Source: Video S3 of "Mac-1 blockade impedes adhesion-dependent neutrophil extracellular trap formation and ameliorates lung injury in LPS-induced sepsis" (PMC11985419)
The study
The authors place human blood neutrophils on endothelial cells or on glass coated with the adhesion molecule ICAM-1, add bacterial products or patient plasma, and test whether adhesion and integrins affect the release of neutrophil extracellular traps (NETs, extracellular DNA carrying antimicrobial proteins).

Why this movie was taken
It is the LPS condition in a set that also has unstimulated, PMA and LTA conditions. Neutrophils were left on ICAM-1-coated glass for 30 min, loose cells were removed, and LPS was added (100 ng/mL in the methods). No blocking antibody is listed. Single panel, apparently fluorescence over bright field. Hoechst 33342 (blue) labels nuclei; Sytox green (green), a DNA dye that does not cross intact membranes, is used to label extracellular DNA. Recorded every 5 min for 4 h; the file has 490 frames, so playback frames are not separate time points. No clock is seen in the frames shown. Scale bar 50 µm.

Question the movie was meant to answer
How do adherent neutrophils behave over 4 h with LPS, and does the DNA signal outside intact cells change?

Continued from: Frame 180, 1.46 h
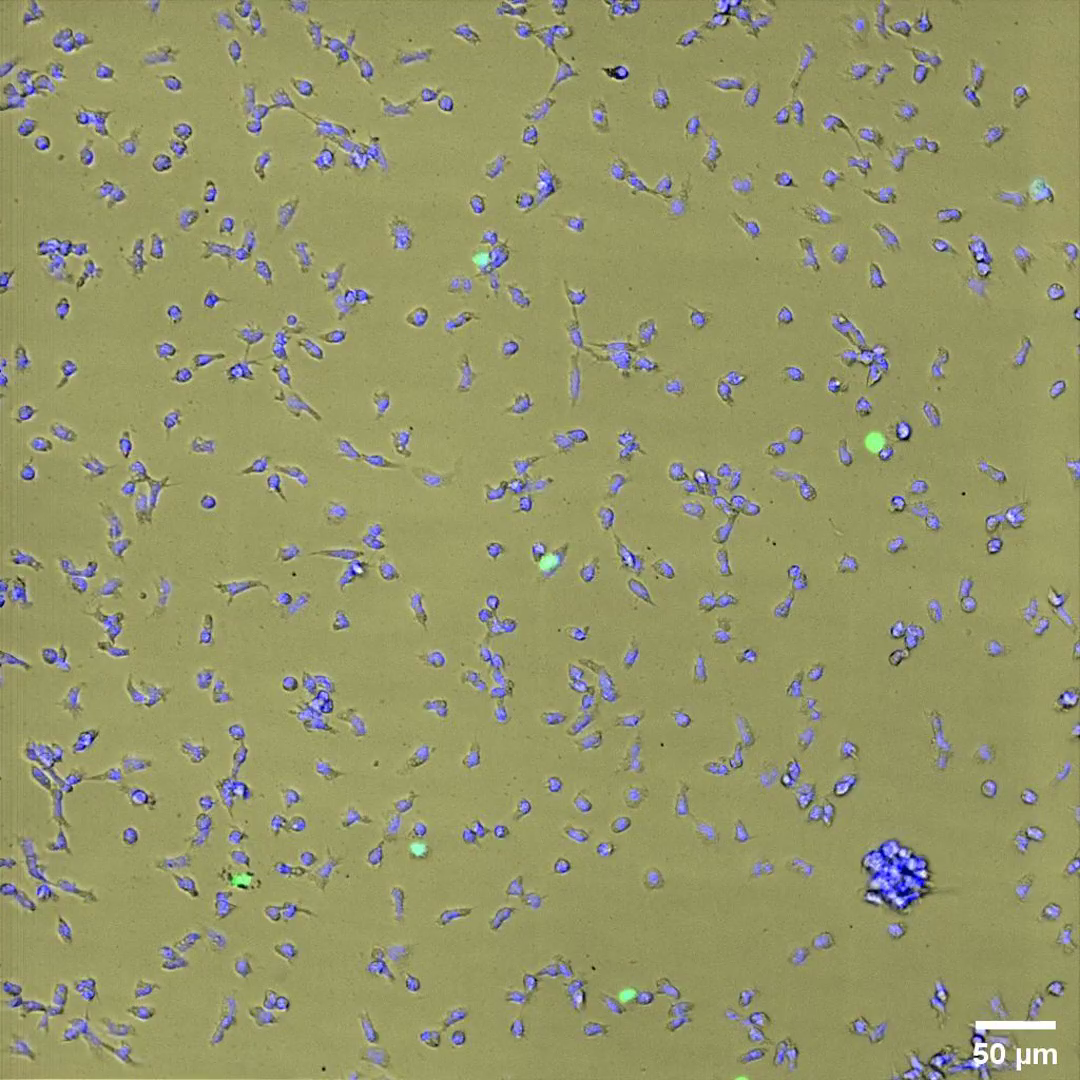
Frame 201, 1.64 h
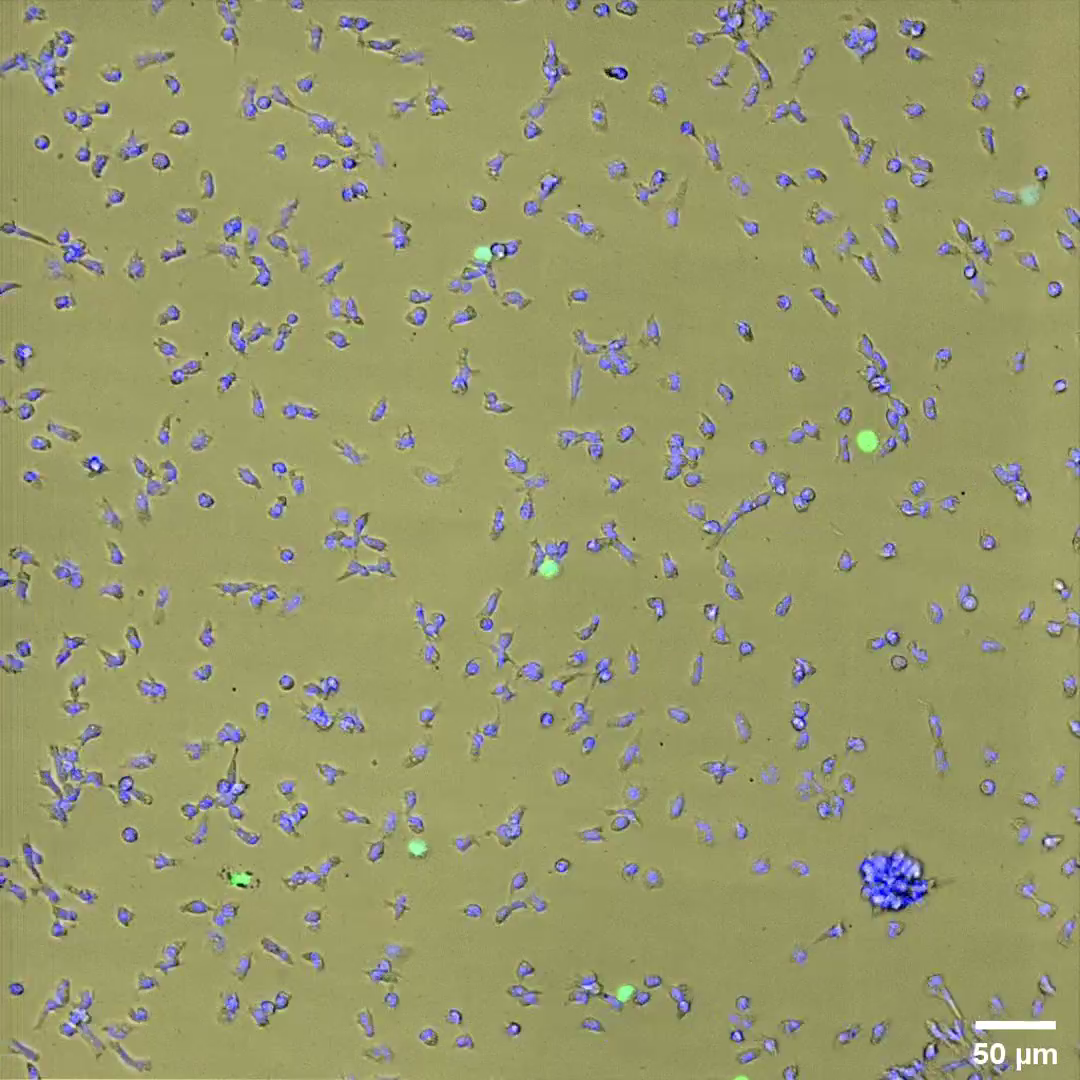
The neutrophils are still cycling between clumping and crawling apart, with no move toward NET release. The group right of centre shows how fluid these contacts are: it drew into a knot with a trailing cell, opened into an arc, then stretched into a single file. The chain up and to the left of the large aggregate spread into a loose, flat group, so those cells gained substrate contact rather than joining their large neighbour. One new compact clump has formed near the upper right edge; whether it lasts will separate stable aggregation from another brief contraction.

The large aggregate again pushed out a pale bulge, then rounded back into a rosette of similar size. This repeat supports cells shifting and piling up within it, probably under actomyosin tension, rather than recruitment.

Around the central dead cell, living partners changed, from one on each side to several pressed together. Sytox remains confined to the same few bodies, so intact membranes persist almost everywhere. The dead cell left of centre in the lower half is now swelling, however: its DNA has widened from about 8 to 10 µm while its Hoechst signal faded by a third. That cell took up dye before its nucleus loosened, so here chromatin unpacking follows membrane failure, probably passively.

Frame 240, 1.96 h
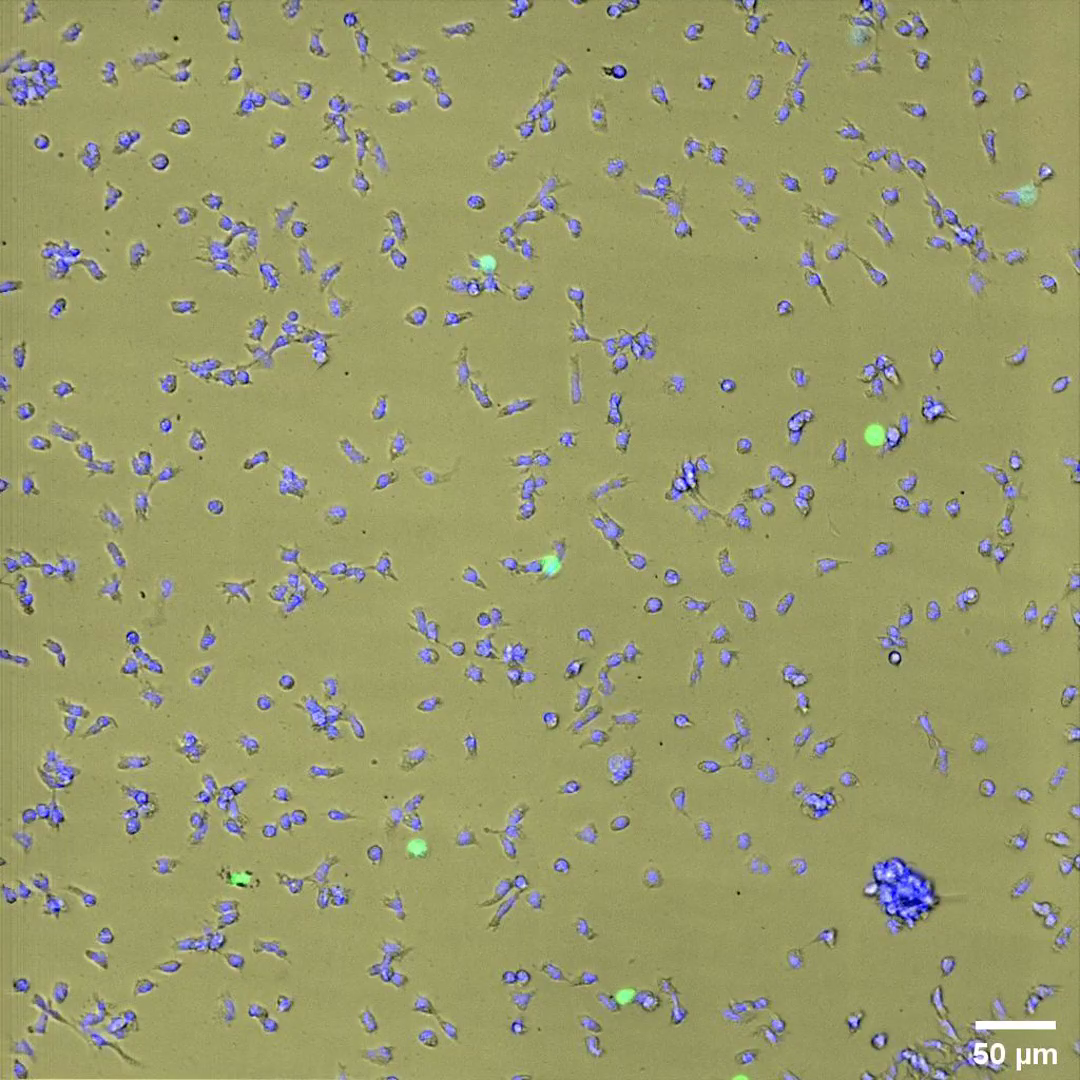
One more neutrophil has lost membrane integrity, this time next to an aggregate. The compact clump near the upper right edge, which I flagged last time, has opened into separate cells, so it was another brief contraction. Where it sat, one cell first showed a pale, blurred Hoechst signal without its compact nucleus; within about five minutes a soft-edged Sytox-positive patch about one cell wide replaced it. Chromatin apparently spread through the cell before dye entered, an order reported for NETosis (PMC6138659). The cell is probably a former clump member, though a dying cell carried there would look the same. It shows no strands or spreading, so NET formation stalled or still incomplete is possible, and necrosis is not excluded.

Elsewhere the living cells keep regrouping. The flat group up and to the left of the large aggregate has drawn back into a tight knot, the upper-left chain has packed into a rosette, and the file right of centre has bunched up. The large aggregate has changed from round to more oblong at similar size and still excludes Sytox. Crowding alone is therefore not enough to make cells permeable here, at least so far.

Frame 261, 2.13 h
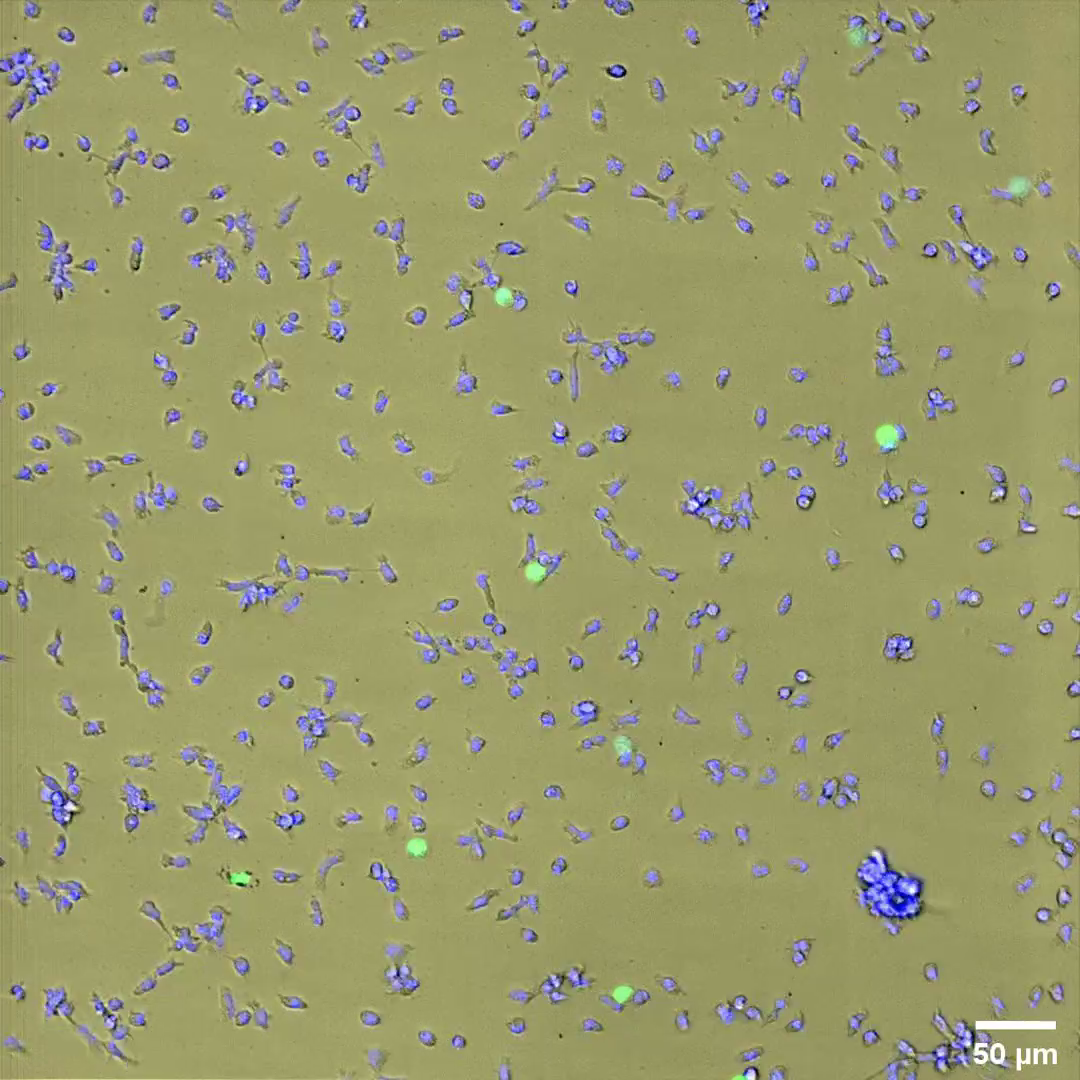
Another neutrophil is losing membrane integrity, this time among loosely spaced cells below centre. A swollen, speckled Hoechst body there turned pale and then weakly Sytox-positive over about ten minutes, most likely as dye reached its DNA through a failing membrane. Its chromatin had expanded well beyond a normal compact nucleus before dye entered, an order reported for NETosis (PMC6138659), so early NET formation is a real candidate, though necrosis after swelling is not excluded. The patch stays about one cell wide, with a living neutrophil against it and no strands. The patch near the upper right edge has brightened without spreading, which confirms lasting permeability there.

Living cells keep moving the dead ones: the body above centre shifted about 20 µm amid crawling neighbours, and the central one moved again. The two groups right of centre joined into one arc, and scattered cells farther right drew into a new rosette, while the upper-left rosette loosened. The large aggregate changed shape without clear growth and still excludes Sytox.

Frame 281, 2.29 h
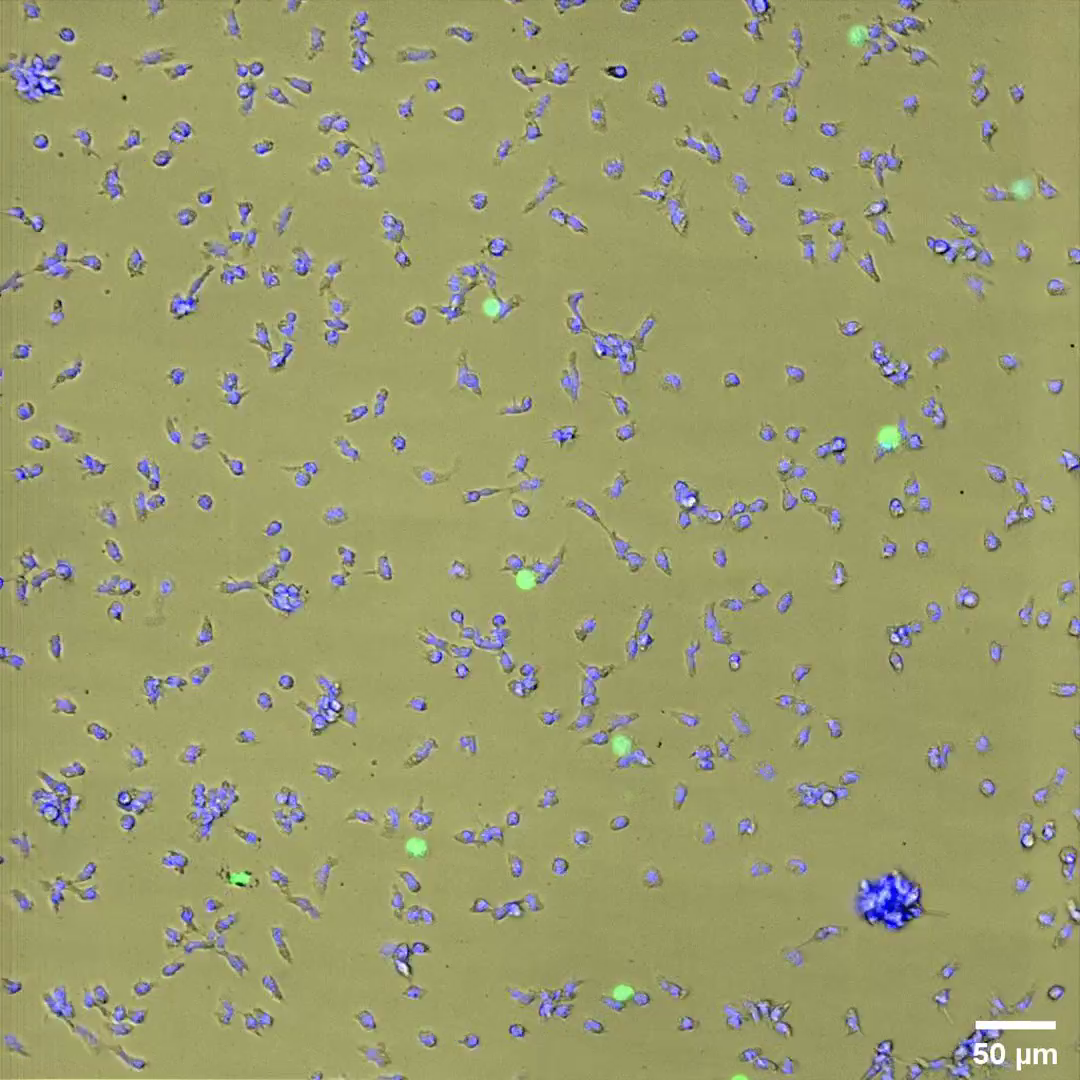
The dying neutrophil below centre has now clearly lost its membrane barrier. Its Sytox signal rose over about ten minutes, and the speckled texture has smoothed into a more even disc still about one cell wide. Dye is probably reaching more of its DNA; loss of nuclear lobes and chromatin loosening could also smooth the pattern, as in early NETosis, but so could necrosis. No DNA extends beyond the cell outline, and no additional Sytox-positive cell is evident.

The living cells keep contracting and releasing. The large aggregate drew in its protruding upper part and rounded into a tighter rosette that still excludes Sytox, so it compacted without clear recruitment. The upper-left group and a branched chain in the lower left also packed together, whereas the new rosette farther right, flagged last time, loosened. The arc right of centre gathered into a star-like knot, then drew out into a chain. Beside crawling neighbours, the body above centre shifted about 10 µm, and the central one moved about 15 µm in a single five-minute step before ending 8 µm from where it began, again fitting passive displacement.

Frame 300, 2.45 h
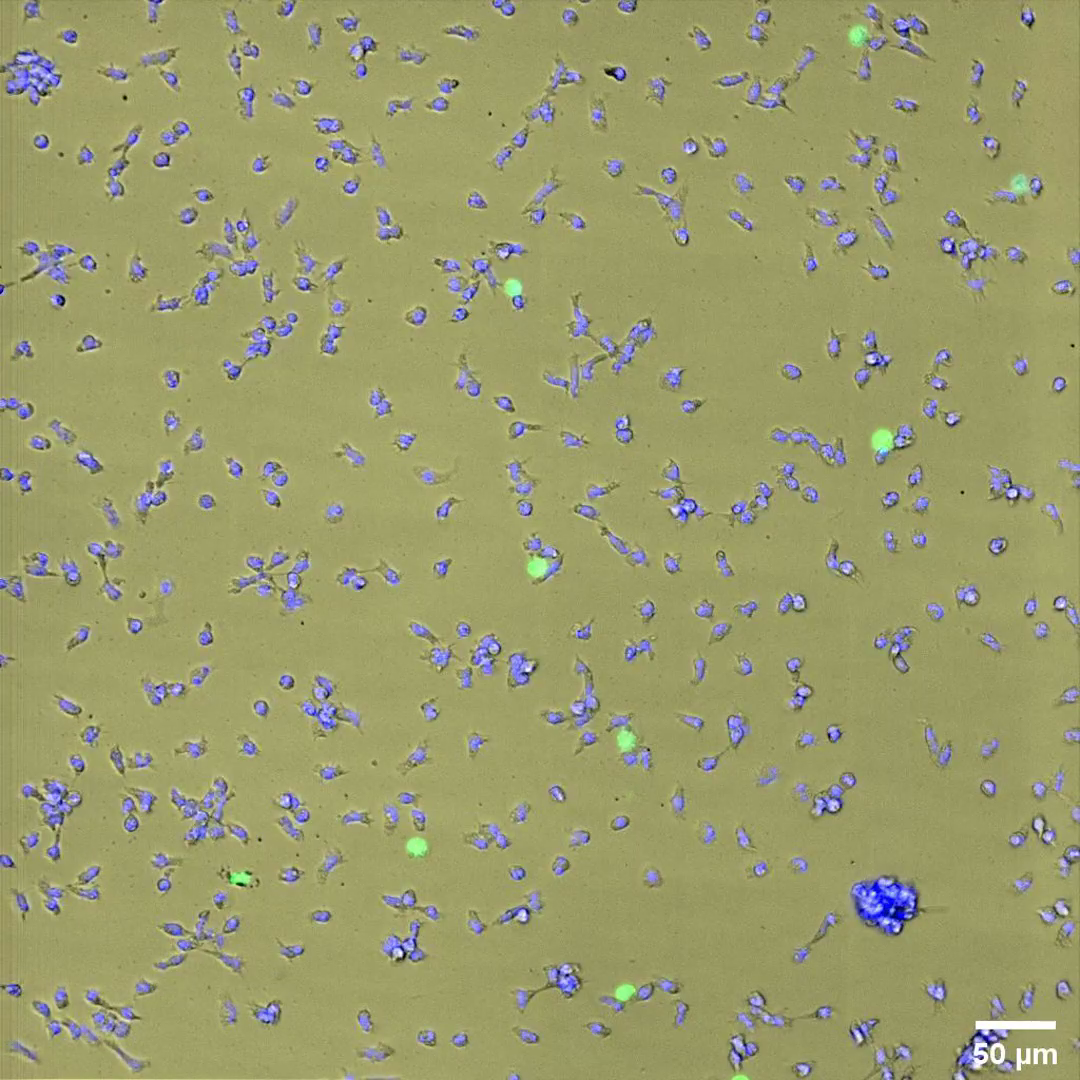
The neutrophils have again reshuffled their contacts, and no further cell has visibly lost membrane integrity. The clump left of centre opened into a branched, star-like group whose cells stay linked by thin processes, suggesting that they crawled apart on ICAM-1 faster than their cell–cell bonds could release. The knot in the upper middle also drew out into branches, while neighbours below centre and near the bottom packed into clumps. Opposite changes in nearby groups fit local adhesion and contractility better than one field-wide signal. The large aggregate kept a similar size and smoothed its outline, so I see no recruitment.

The dead body above centre moved nearly 20 µm, and the central one about 10 µm, each with living cells touching it. That is within reach of crawling neutrophils, so pushing or towing is plausible.

The recently permeable cell below centre remains about one cell wide, without strands or a DNA cloud. Its chromatin is still confined, giving no new support for NET release.

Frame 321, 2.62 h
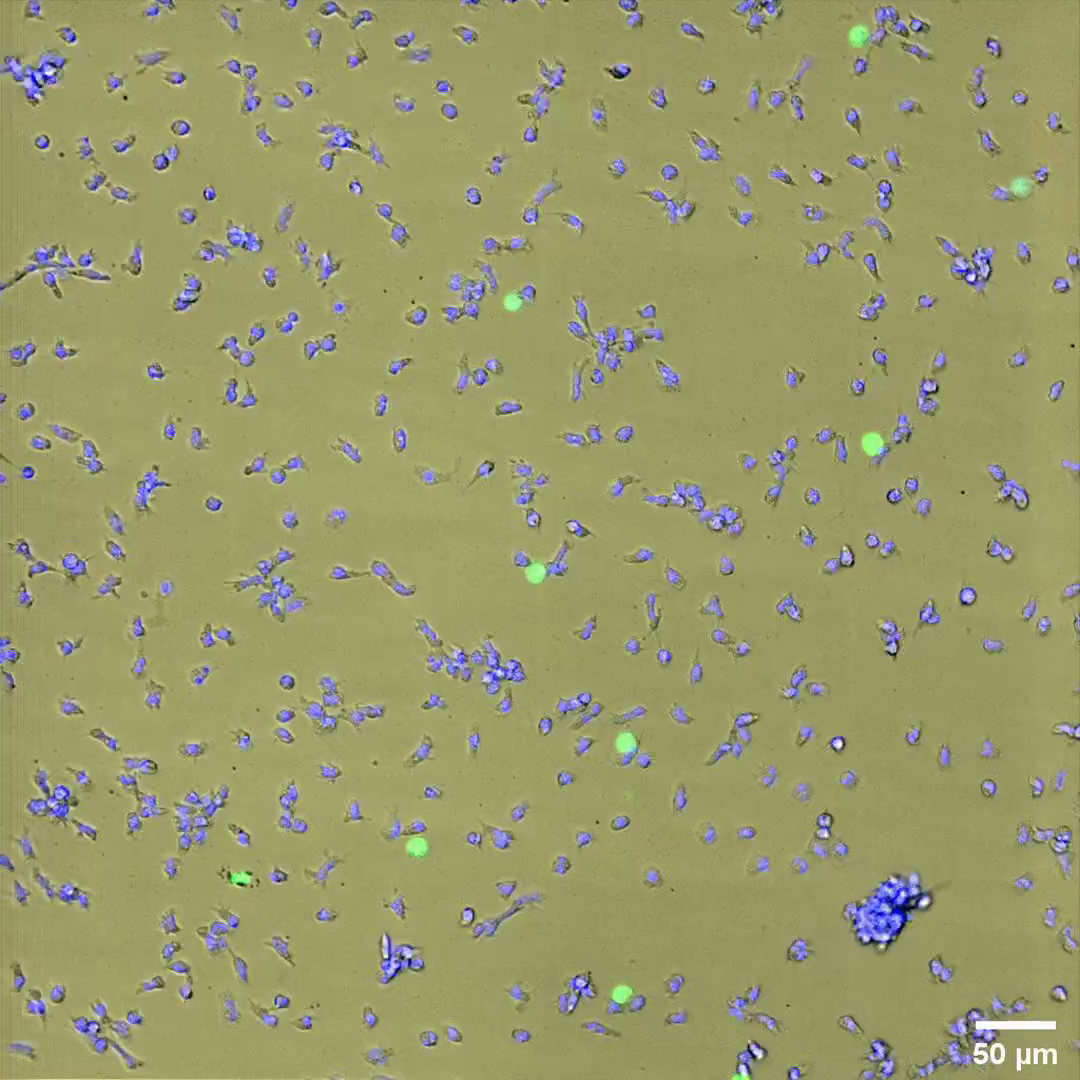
The large aggregate is loosening and reshaping while its cells keep their membranes intact. Within about five minutes, it went from a round rosette to an oblong body with separately visible nuclei; one cell then stuck out from its upper edge, and the mass finally tilted, with pale, probably piled-up cells on its far side. Its cohesion is therefore dynamic: neutrophils seem to slide over one another under actomyosin tension. The elongated cell that pointed toward it from the lower left is gone and may have joined, but spreading alone could explain the wider outline.

Nearby groups behave differently again. The two right of centre merged into one packed chain, the loose group near the upper right drew into a knot, and the upper-left rosette opened.

The newest dead cell, below centre, has become a smooth, bright Sytox disc that stays one cell wide. With no strands and no clear new positive cell, there is still no visible NET release.

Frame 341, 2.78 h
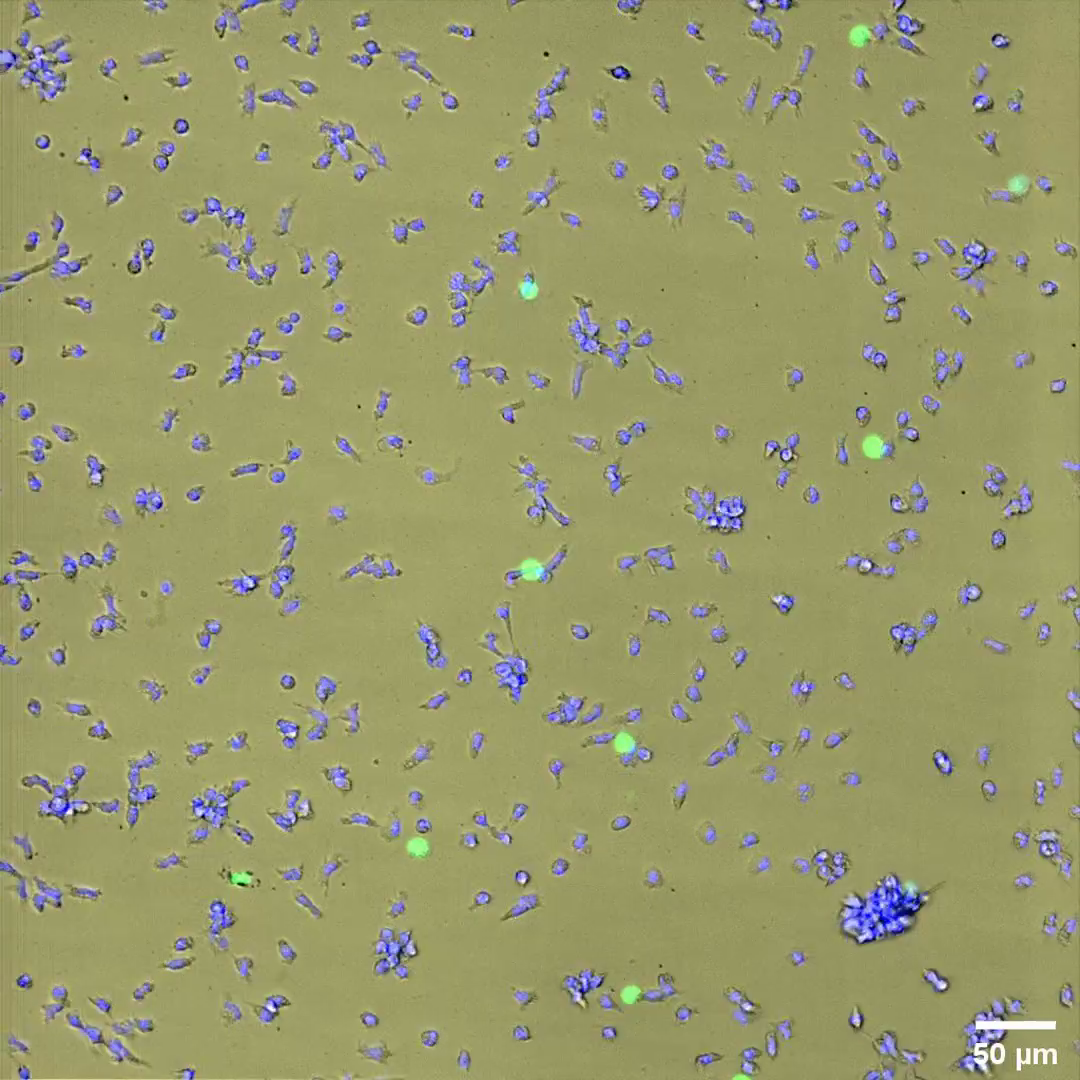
The large aggregate may now contain its first neutrophil with a failing membrane. A faint Sytox tint about one cell wide has appeared at its upper edge, beside the long process, where I had read pale cells as merely piled up. It is weak and seen only at the end of this interval, so it needs following; a dying member or a dead cell carried there could both explain it. The rest still excludes Sytox, and the mass has flattened from a tilted oblong into a broad body with distinct nuclei, without clear recruitment.

Nearby, the packed chain right of centre contracted into a rosette and held. The branched group below and left of centre split: one part drew into a knot, later tethered to a cell by a long thin process, probably membrane stretched as that cell crawled against its adhesion. The dead body above centre moved about 12 µm beside living cells. No strands or DNA cloud are visible.

